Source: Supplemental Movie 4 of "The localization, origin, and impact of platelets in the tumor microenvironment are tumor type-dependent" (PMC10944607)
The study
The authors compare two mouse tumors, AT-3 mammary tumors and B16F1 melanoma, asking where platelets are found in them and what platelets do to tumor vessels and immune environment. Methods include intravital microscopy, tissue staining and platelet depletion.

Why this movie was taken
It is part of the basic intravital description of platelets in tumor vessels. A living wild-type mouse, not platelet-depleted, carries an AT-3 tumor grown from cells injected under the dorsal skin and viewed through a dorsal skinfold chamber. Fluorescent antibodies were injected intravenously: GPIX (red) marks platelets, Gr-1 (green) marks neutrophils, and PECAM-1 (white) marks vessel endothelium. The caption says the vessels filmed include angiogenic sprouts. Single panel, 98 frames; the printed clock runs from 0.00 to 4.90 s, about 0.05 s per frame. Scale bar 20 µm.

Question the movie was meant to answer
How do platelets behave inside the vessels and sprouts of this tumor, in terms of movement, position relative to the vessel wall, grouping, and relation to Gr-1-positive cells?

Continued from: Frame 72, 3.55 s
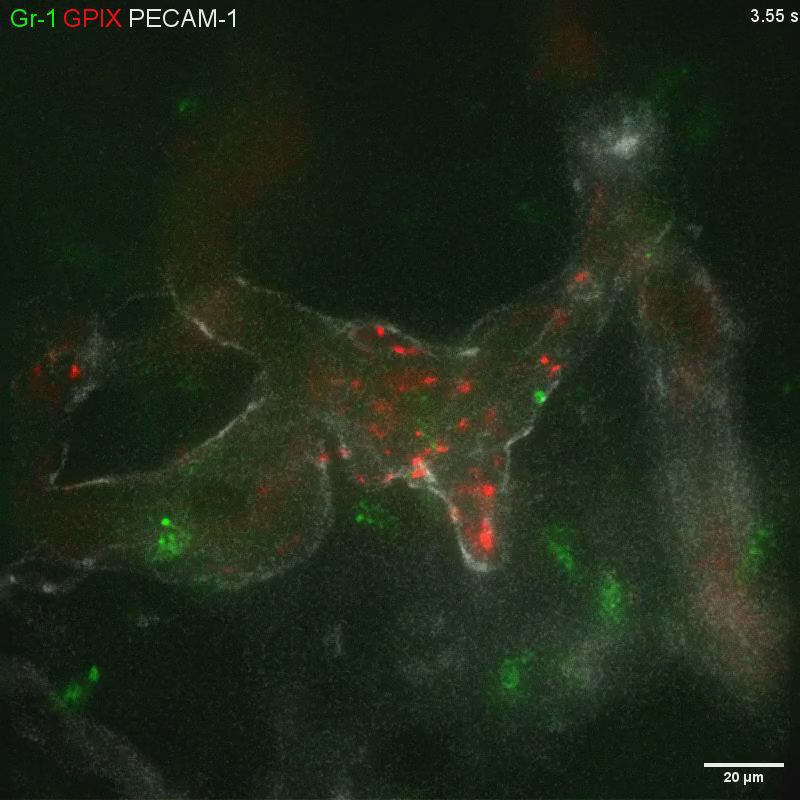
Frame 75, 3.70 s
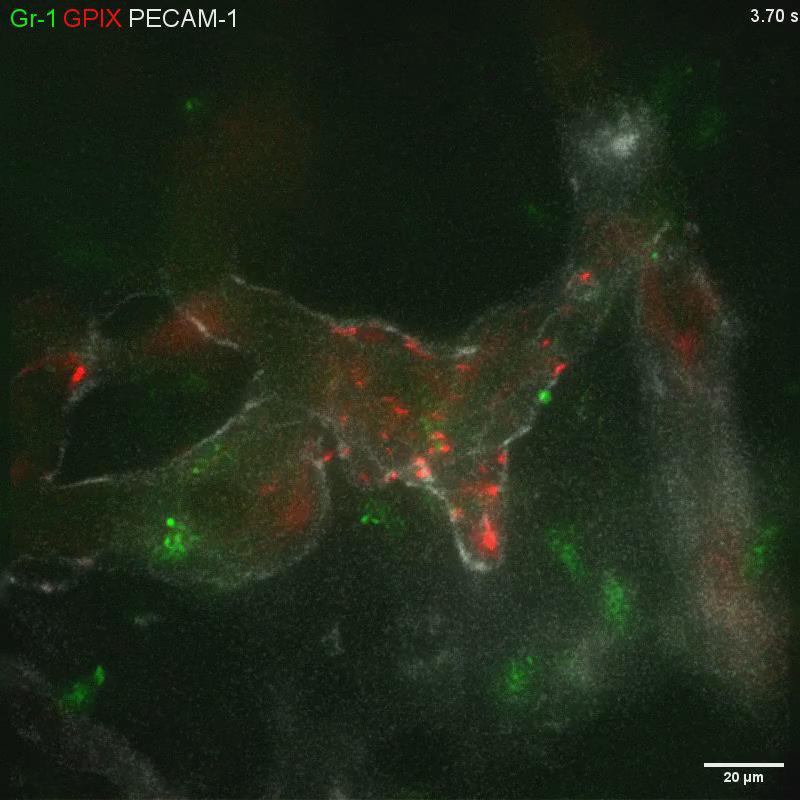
A pair of platelets paused on the same stretch of vessel wall now splits, showing how weakly at least one was restrained. Just beyond the wall-lining Gr-1-positive cell, the newcomer that had earlier slid off that cell moves on up the branch at roughly 30 µm/s after pausing for about half a second. Its partner, on the wall since the movie began, stays put. The former leader farther up dims out of focus after creeping a little further. Platelets here probably stop and go individually, through brief tethering or uneven near-wall flow.

At the junction's Gr-1 patch, the platelet at one end persists while another appears to creep along the patch at about 30 µm/s, and compact GPIX spots now cluster over it. Opposite-wall platelets run at 60 to 110 µm/s, so those by the patch are slowed, but earlier clusters here dispersed within 0.1 s.

Hazy GPIX signal entering the rounded limb suggests another platelet pulse. The sprout-bearing wall row, base cluster and tip group shift only with the tissue, about 1 µm, while a platelet sharpens against the sprout mouth's far wall.

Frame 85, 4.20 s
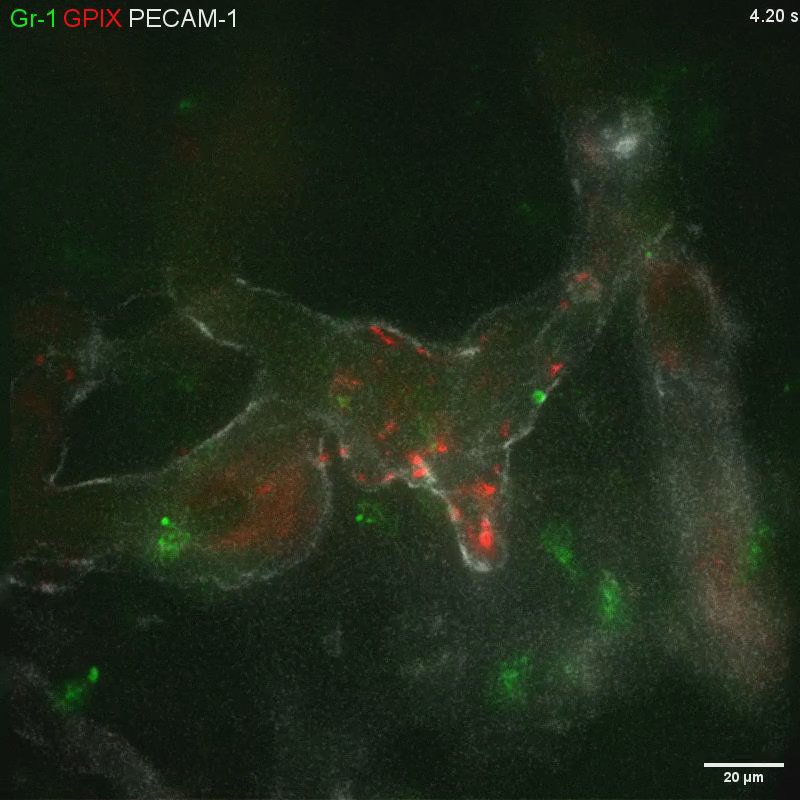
The pulse of platelets drains out of the junction and leaves the held ones exposed. The cluster over the Gr-1 patch disperses by about 3.95 s, as earlier clusters did. The compact platelet at the end of the patch nearest the sprout's base stays through 4.20 s, as it has since the movie began, making it the best candidate for neutrophil contact, though shared attachment to the wall remains possible. The sprout-bearing wall row, base cluster, sprout band and tip group shift only with the tissue.

Along the opposite wall, a GPIX band roughly 10 µm long glides at about 100 µm/s without being captured, either several platelets in file or a small moving group. Streaks continue around the rounded limb, and a larger hazy pulse fills it by 4.20 s.

At the sprout mouth, the far-wall platelet resumes creeping toward the wall-lining Gr-1-positive cell, at about 15 µm/s. The long-held platelet beyond that cell stays, while its former partner creeps on up the branch. A small Gr-1 signal enters the junction from the upstream limb at about 4.10 s, is sharp at 4.15 s and has moved several µm inward by 4.20 s, so it is probably a cell carried in with the blood.

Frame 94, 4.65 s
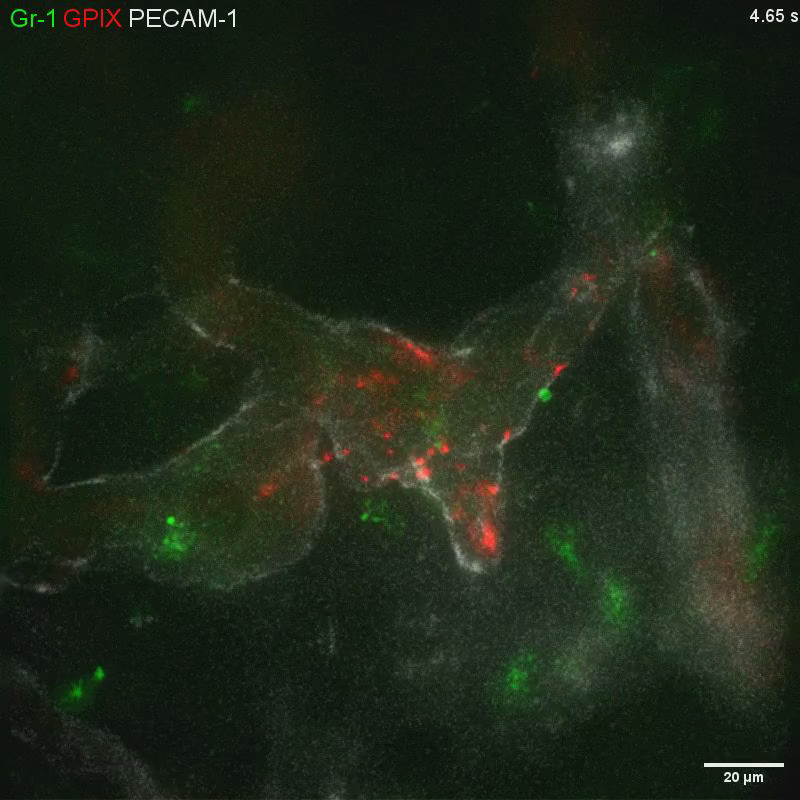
A new pulse of platelets sweeps through the junction without dislodging the wall-held ones. Hazy GPIX signal in an upstream limb at 4.30 s probably marks its arrival; by 4.50 s platelets fill the center and opposite side. A group along the opposite wall advances at about 80 µm/s and draws out into a band by 4.65 s, as expected of shear.

The small Gr-1 signal is a passing cell: it travels toward the junction's Gr-1 patch at roughly 50 µm/s, then merges with the signal there from about 4.55 s. The platelet at the patch's end stays, and fainter GPIX signal that has been there from the start still bridges it to the base cluster. This short chain favors local adhesion, but its neighbors include platelets and endothelium as well as the Gr-1-positive cell.

The platelet creeping from the sprout mouth speeds up to about 50 µm/s and passes within 3 µm of the wall-lining Gr-1-positive cell near 4.45 s, slowing somewhat but not stopping. Another takes its place on the mouth's far wall and moves at about 25 µm/s. The sprout-bearing wall row, tip group and the long-held platelet beyond the Gr-1-positive cell move only with the tissue.

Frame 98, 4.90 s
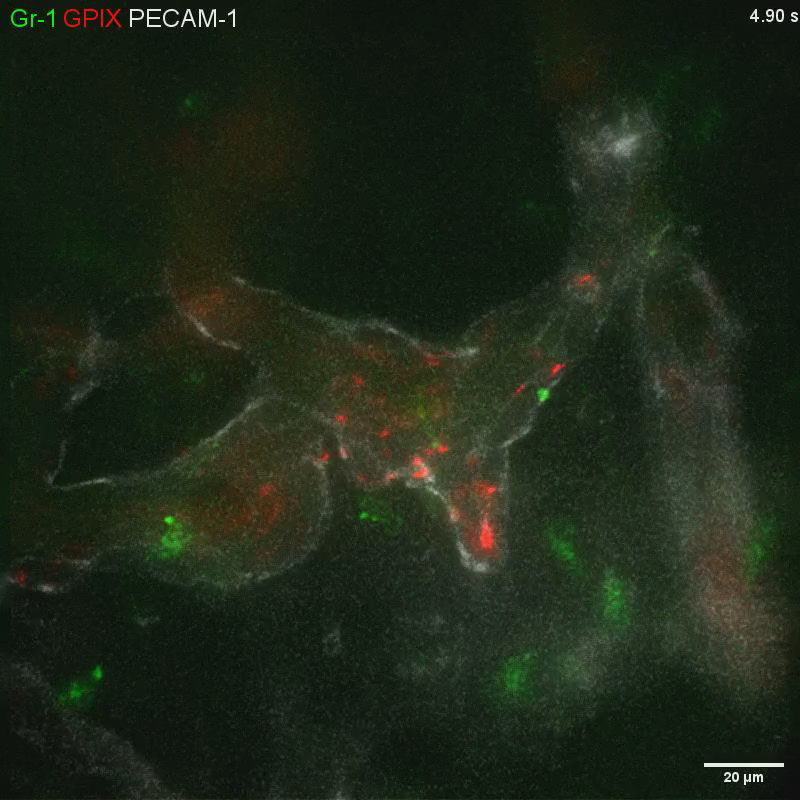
The pulse drains along the opposite wall, and one platelet leaves the sprout mouth's slow lane. Its pace rises from about 25 to roughly 60 µm/s, as its predecessor's did on the same stretch. By 4.90 s it is stretched and lies about 6 µm from the wall-lining Gr-1-positive cell, not touching it. It has probably moved off the wall into faster flow, so speed in this lane follows position in the flow more than any hold by the neutrophil.

The opposite-wall band thins as GPIX signal enters the branch, and fresh haze in the upstream limb suggests another pulse. Faint Gr-1 signal beyond the junction's patch at 4.70 to 4.80 s may be the passing cell moving on, but it is too dim to follow.

The base cluster, patch-end platelet, the platelet on the branch wall and the sprout-tip group all stay. Over the movie, then, most platelets stream past a small wall-held or sprout-trapped population that keeps its place in every frame, and mobile groups disperse. Adhesion at the walls is likely, but five seconds cannot establish its duration, and neutrophil binding remains unproven.

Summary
The tumor vessel is a wide, branched blood space lined by PECAM-1-positive endothelium, with a tapering pouch that is probably a lumenized, blind-ended sprout. Platelets here behave according to local flow and wall contact. Those along the wall opposite the sprout run mostly at 40–110 µm/s, and some in the rounded limb exceed 100 µm/s. Fresh platelet batches enter near 0.95, 1.6, 1.95, 2.55, 3.3 and 4.45 s, then thin out.

Groups in the stream are short-lived: a compact mass near 0.30 s has scattered by 0.70 s, and crowds over the junction's Gr-1 patch clear by 2.65 and 3.95 s. Platelets from the sprout's base cross the sprout mouth and creep along its far wall at 10–30 µm/s, then often speed up to about 50 µm/s toward the branch. About a dozen GPIX spots keep their place in every frame, moving only with the tissue: the sprout's tip group and band, the base cluster, a row on the sprout-bearing wall, one at the end of the Gr-1 patch, and one on the branch wall. Adhesion probably holds those on the wall; stagnation alone could hold those in the sprout.

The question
The movie answers partly. Movement and position are clear: most platelets stream, some creep near the wall, and a minority stay at the wall or in the sprout throughout. Grouping is partly answered: mobile crowds disperse (0.30–0.70 s, 2.60–2.70 s), while persistent groups sit at the sprout's base and tip, although aggregation cannot be told from close packing.

The relation to Gr-1-positive cells is only suggestive. Some platelets stop beside these cells and leave: one in the rounded limb (0.30–0.55 s), and at the wall-lining cell unbroken GPIX contact from about 2.05 to 2.80 s as platelets came and went. Others pass that cell without stopping (3.20–3.30, 4.45 s), and one pauses farther along, away from it (3.15–3.60 s). One platelet stays at the end of the junction's patch from 0.00 to 4.90 s, but adhesion to shared endothelium could explain that. Five seconds in one focal plane cannot establish firm adhesion, activation or binding.

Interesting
First, platelets deep in the sprout persist in every frame while those at its mouth exchange with the junction. The blind end may trap platelets, which could concentrate what they release near growing endothelium. Retention is clear over five seconds; its cause is not. Minutes-long volumetric imaging with an injected flow tracer and a platelet activation marker such as P-selectin would separate stagnation from adhesion.

Second, platelets reach the junction in irregular batches roughly 0.4–1 s apart. The whole tissue jerks by about 1 µm at 3.0 per second, about 180 per minute, close to breathing in ketamine/xylazine-anesthetized mice (183 per minute, heart 236 per minute) [PMC8222234]; the anesthetic used here is unknown to me. The junction's batches do not keep that rhythm, so uneven partitioning of blood upstream is the likelier cause. In the rounded limb GPIX signal tends to rise just after each jerk, which is weak evidence that breathing modulates flow or focus there. Recording respiration and labeled red cells together would test it.

Third, held platelets concentrate on the sprout-bearing wall, and the base cluster overlaps PECAM-1 signal. Endothelial gaps or exposed matrix there could capture them, but this is a guess: low shear could suffice, and platelets carry PECAM-1 themselves. Staining for von Willebrand factor and collagen, plus receptor blockade, would help.

